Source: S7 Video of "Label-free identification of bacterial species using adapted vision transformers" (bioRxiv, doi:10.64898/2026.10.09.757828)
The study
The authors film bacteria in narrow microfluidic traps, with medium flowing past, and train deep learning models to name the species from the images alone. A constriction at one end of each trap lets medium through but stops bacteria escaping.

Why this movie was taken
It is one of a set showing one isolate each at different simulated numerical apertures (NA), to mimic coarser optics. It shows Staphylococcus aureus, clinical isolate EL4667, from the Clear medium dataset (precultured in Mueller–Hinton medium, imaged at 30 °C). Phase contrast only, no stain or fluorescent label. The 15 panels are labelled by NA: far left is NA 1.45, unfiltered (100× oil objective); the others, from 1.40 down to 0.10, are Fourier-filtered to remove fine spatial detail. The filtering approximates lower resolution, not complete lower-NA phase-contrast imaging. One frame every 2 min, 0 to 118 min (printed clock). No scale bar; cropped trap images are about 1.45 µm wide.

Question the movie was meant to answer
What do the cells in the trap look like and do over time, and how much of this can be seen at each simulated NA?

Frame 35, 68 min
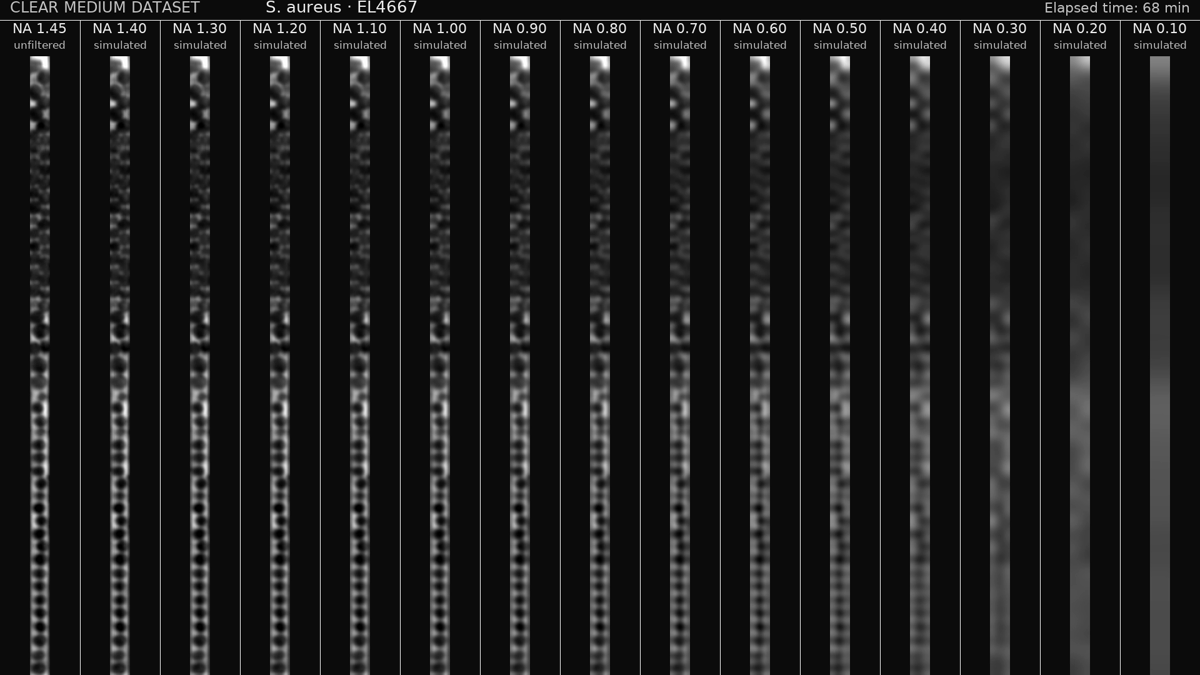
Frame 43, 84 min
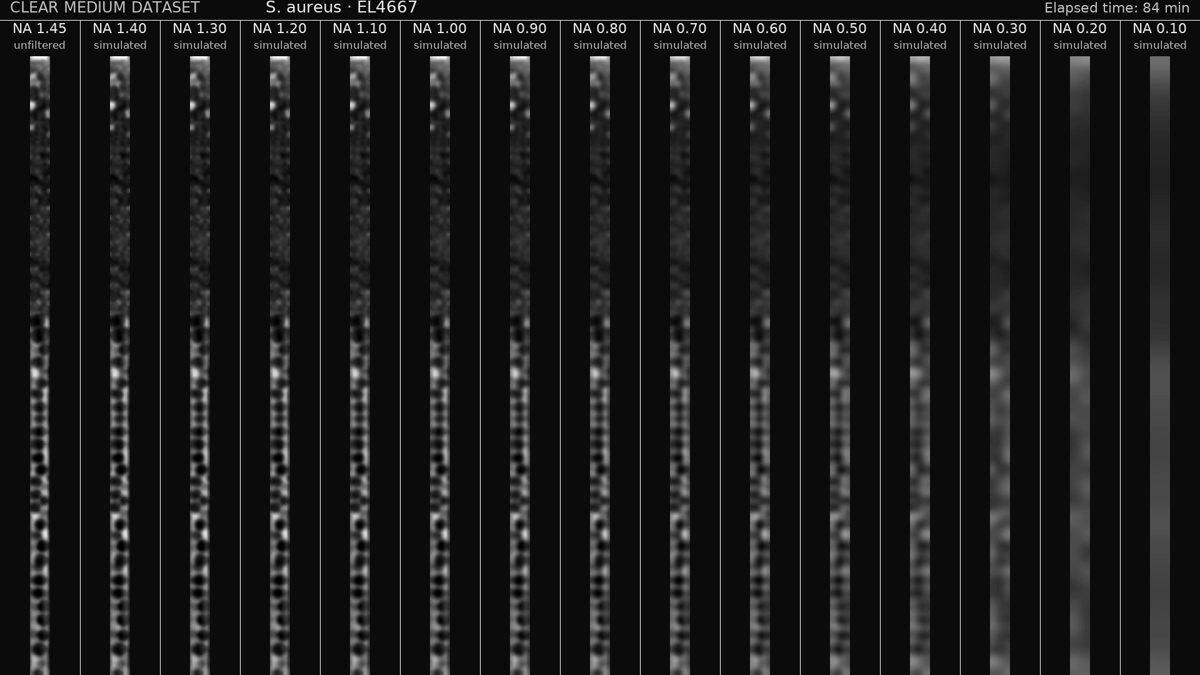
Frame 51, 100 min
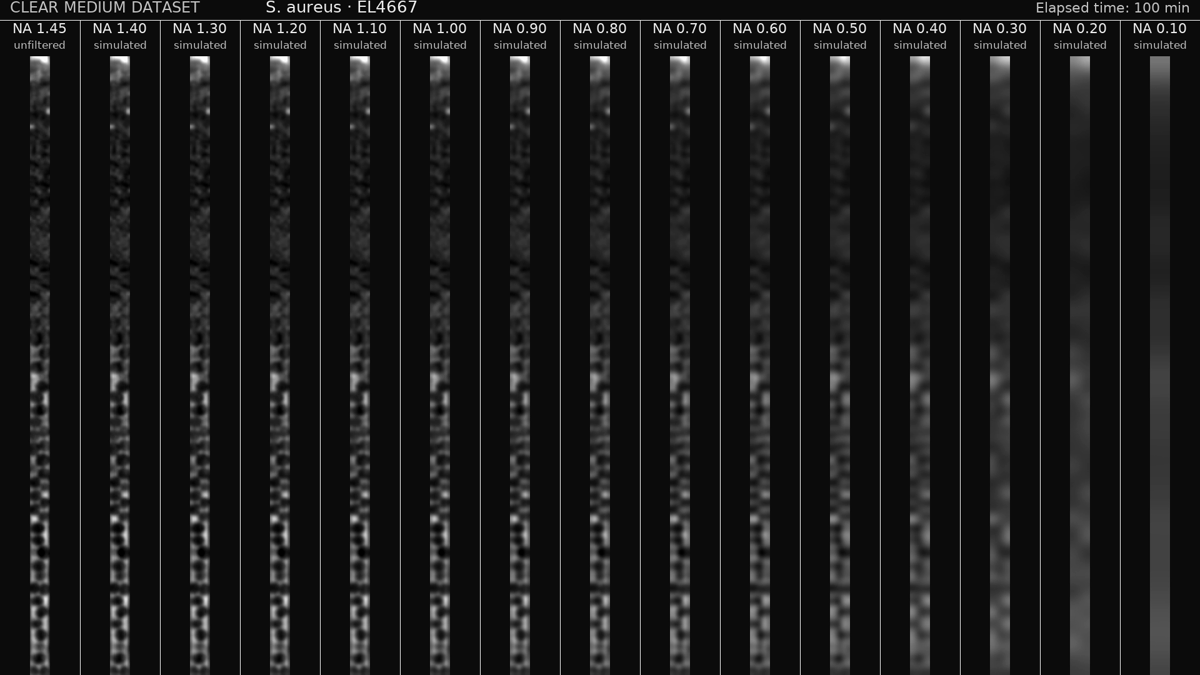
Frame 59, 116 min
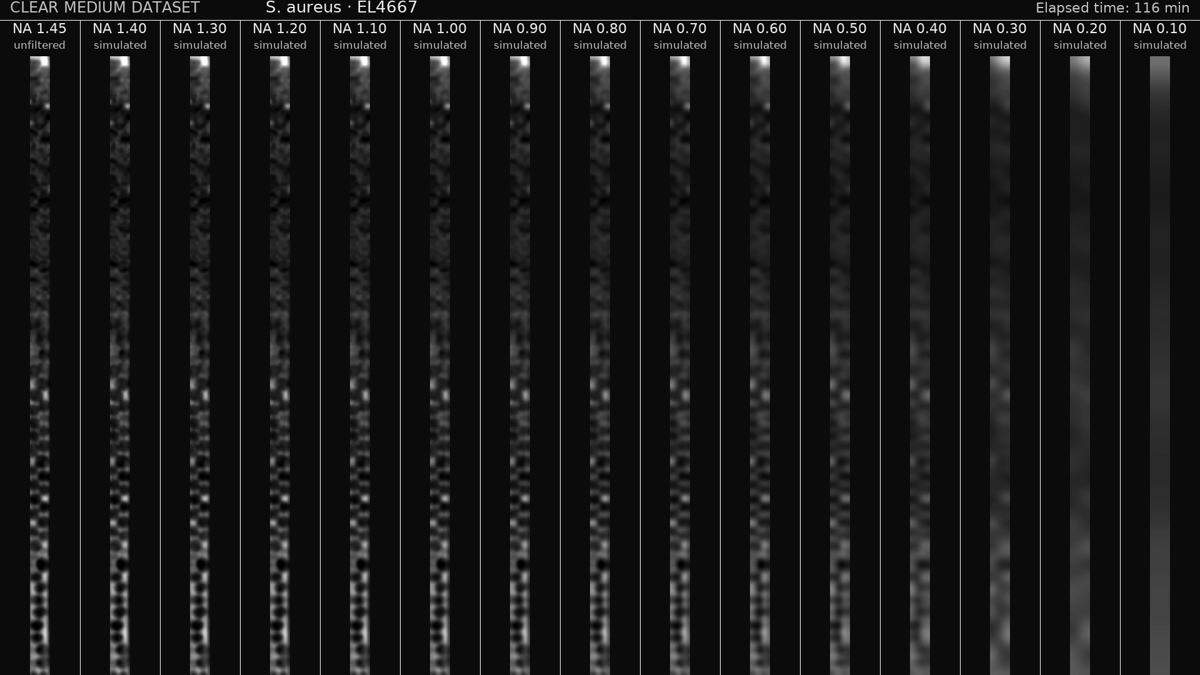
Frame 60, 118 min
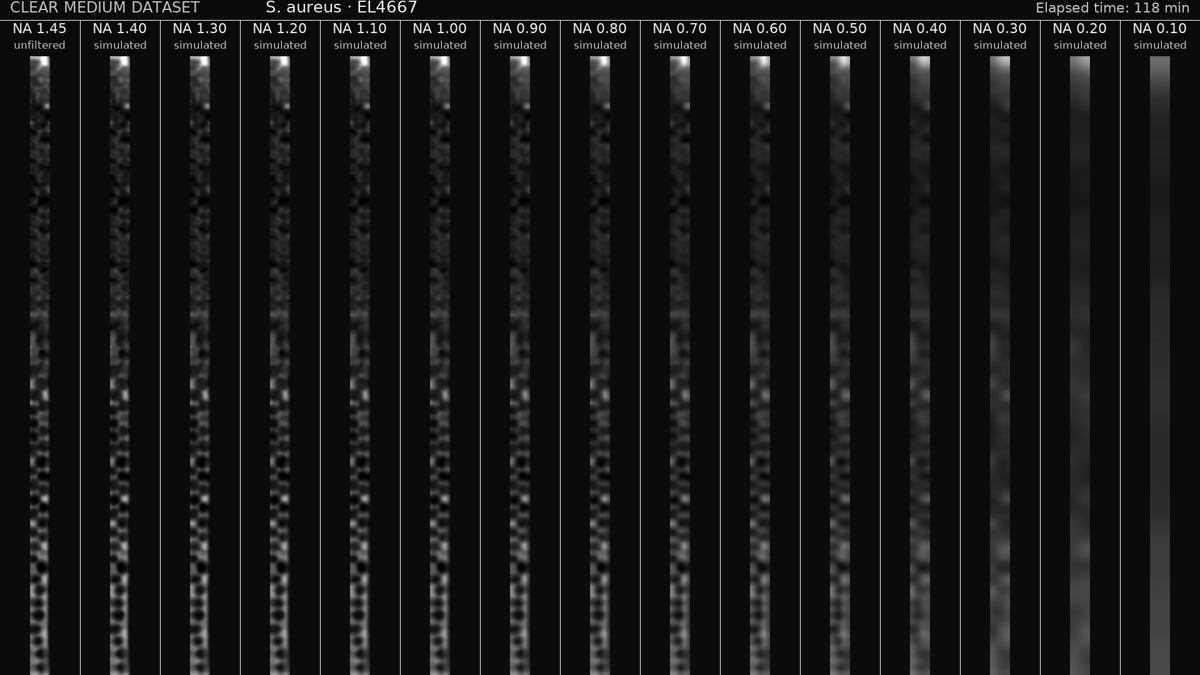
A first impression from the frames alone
Growth output seems to stop after about 64 min while the inner cells keep darkening: missing biomass. Seen: the column lengthens quickly until about 18 min. The outer cocci then move out by roughly three, eight and nearly three cell widths in separate episodes up to 64 min. From 64 to 118 min there is almost no net outward transport: one inward slip, and one outward slip of under a cell. Established: S. aureus in rich medium at 30 °C should normally add much biomass in 54 min. Inference: the new volume is stored by stacking in depth or lifting a flexible roof, the cells become denser, or compression and poor medium supply slow growth. These have opposite meanings: hidden growth or growth arrest. Companion traps of other species reportedly did not darken in this way, which weakens fading illumination as the cause.

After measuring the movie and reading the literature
A packed staph column darkens while output drops
In one narrow trap full of Staphylococcus aureus, movement of cells towards the exit fell about eight-fold after 66 minutes while the column went on darkening, which fits cells packing over one another more than a complete stop in growth, although depth and growth rate were not measured.

The decisive tests, depth or roof imaging, cell counts in the dark zone and a growth reporter, cannot be done from this phase-contrast movie, and no tool calls remain. The mechanism is therefore inferred.

What is seen is in one trap. The column exports at least 12.5 cell rows from 18 to 66 min and about 1.5 rows from 66 to 118 min, with one untracked step in each period. The first reader is right about the drop, but it is a slow creep, and the inward slip is inside the column. Meanwhile summed darkness rises from 751 to 979, not smoothly: it is flat from 78 to 90 min.

Is growth hidden or stopped? Total arrest is unlikely, since the sum still rises about 30% and two bands of several cells abreast form. In S1, which includes this trap, static patches darken in 8 of 8 S. aureus traps, and summed darkness keeps rising in 5 of 5 columns with usable stall windows. Patches stretched by more than 5% brighten (327 of 11,634), which fits overlapped cells spreading out again.

Several results weaken this. Moving patches also darken in 8 of 8 traps, faster than static ones in trap 2. Compressed patches do not darken more than static ones. Darkness rises more slowly in stalls than in movement in 5 of 5 columns. The apparent rate in this trap halves after 66 min (0.0111 to 0.0055/min) but had already dipped to 0.0072 earlier, and phase contrast saturates with overlap. So slowing of growth can be neither claimed nor excluded. Fading light is unlikely, but the S. aureus lumen control ends near 84 min.

The long loss of output did not repeat. Six other S. aureus traps filled the view, and all six still made steps of 10 px or more late in the film; this trap made none in 25 tracked steps. Strict pauses differ little, 8 frames against 1-6. A blockage outside the crop could be the trigger.

The paper prints this trap in S4 Fig and another darkening one in S10 Fig without discussing it. S37-S38 Figs, filtered copies of this trap, were not in the supplied files. The nearest paper opened, PMC6173693, already shows bacteria, a staphylococcus included, growing on after filling and lifting a soft roof. What remains is a label-free example in a narrow S. aureus trap: a new case of a known kind. A membrane dye with confocal depth, and a growth reporter inside and outside the dark zone, would decide.

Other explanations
1. Complete growth arrest (about 10%). For: output falls eight-fold, and the darkness sum is flat at 78-90 min. Against: the sum rises about 30% from 66 to 118 min and two multi-cell bands form. Needs a growth reporter; not run.
2. Partial slowing plus storage (about 50%, overlaps the main explanation). For: 0.0111 to 0.0055/min in S7; slower rise in stalls in 5 of 5 S1 columns. Against: saturation of phase contrast predicts the same, and S7 had already dipped to 0.0072/min before the stall.
3. Denser cells, same volume (about 15% as main cause). For: known in yeast. Against: the row pattern turns into overlapping texture, and stretched patches brighten within one frame. Needs quantitative phase; not run.
4. Light, focus or display scaling (about 7% as main cause). Against: lumen stable to about 84 min and E. cloacae stable. Left open: no S. aureus lumen control after that; local defocus is likely.
5. Blockage beyond the crop as the trigger (about 25%). The exit is not in view; untestable here.
6. Lysis or loss through the constriction (about 3%). One event: two large pale bodies vanish near frame 39.
7. A shared flow pulse driving slips: synchrony mean r 0.07, p = 0.04, too weak to hold or exclude.

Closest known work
Nearest opened: PMC6173693 (by keyword), Chu 2018. Bacteria that fill PDMS chambers go on growing, build pressure and lift a flexible roof; E. coli, P. aeruginosa and S. cohnii. Same: growth hidden after filling. Differs: wide chambers, hours, roof measured by confocal. Left as new: only the label-free look of this in one narrow S. aureus trap, with static darkening in 8 of 8 traps and brightening on stretching.
PMC11809470 (by keyword), Kim 2024: yeast become denser under growth-induced pressure. Differs: organism and method.
PMC12416834 (by keyword): same group's seven-species study, no jam or stacking in the passages found.
Not opened: PMC13170230 (title and abstract opening), deformation inhibits S. aureus growth in submicrometer channels; close in species, channels narrower than a cell. PMC5022770 (reference), self-driven jamming in microbial populations; probably the closest concept, by recall only.

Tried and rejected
Slip synchrony as a flow pulse (r 0.07, p 0.04). Row spacing as cell size: zigzag packing doubles the period. Strict pause length as the mark of this trap: 8 frames against 1-6, a poor separator. Tip fits of S1 traps 3 and 6 are distorted by separate cell groups; trap 6 stall windows are invalid and trap 3 whole-record rates are not used. Shifts of 25-45 px with low correlation were treated as ambiguous. Earlier wording that darkening is reversed by slips was narrowed: only patches stretched by more than 5% brighten; moving patches in general still darken.

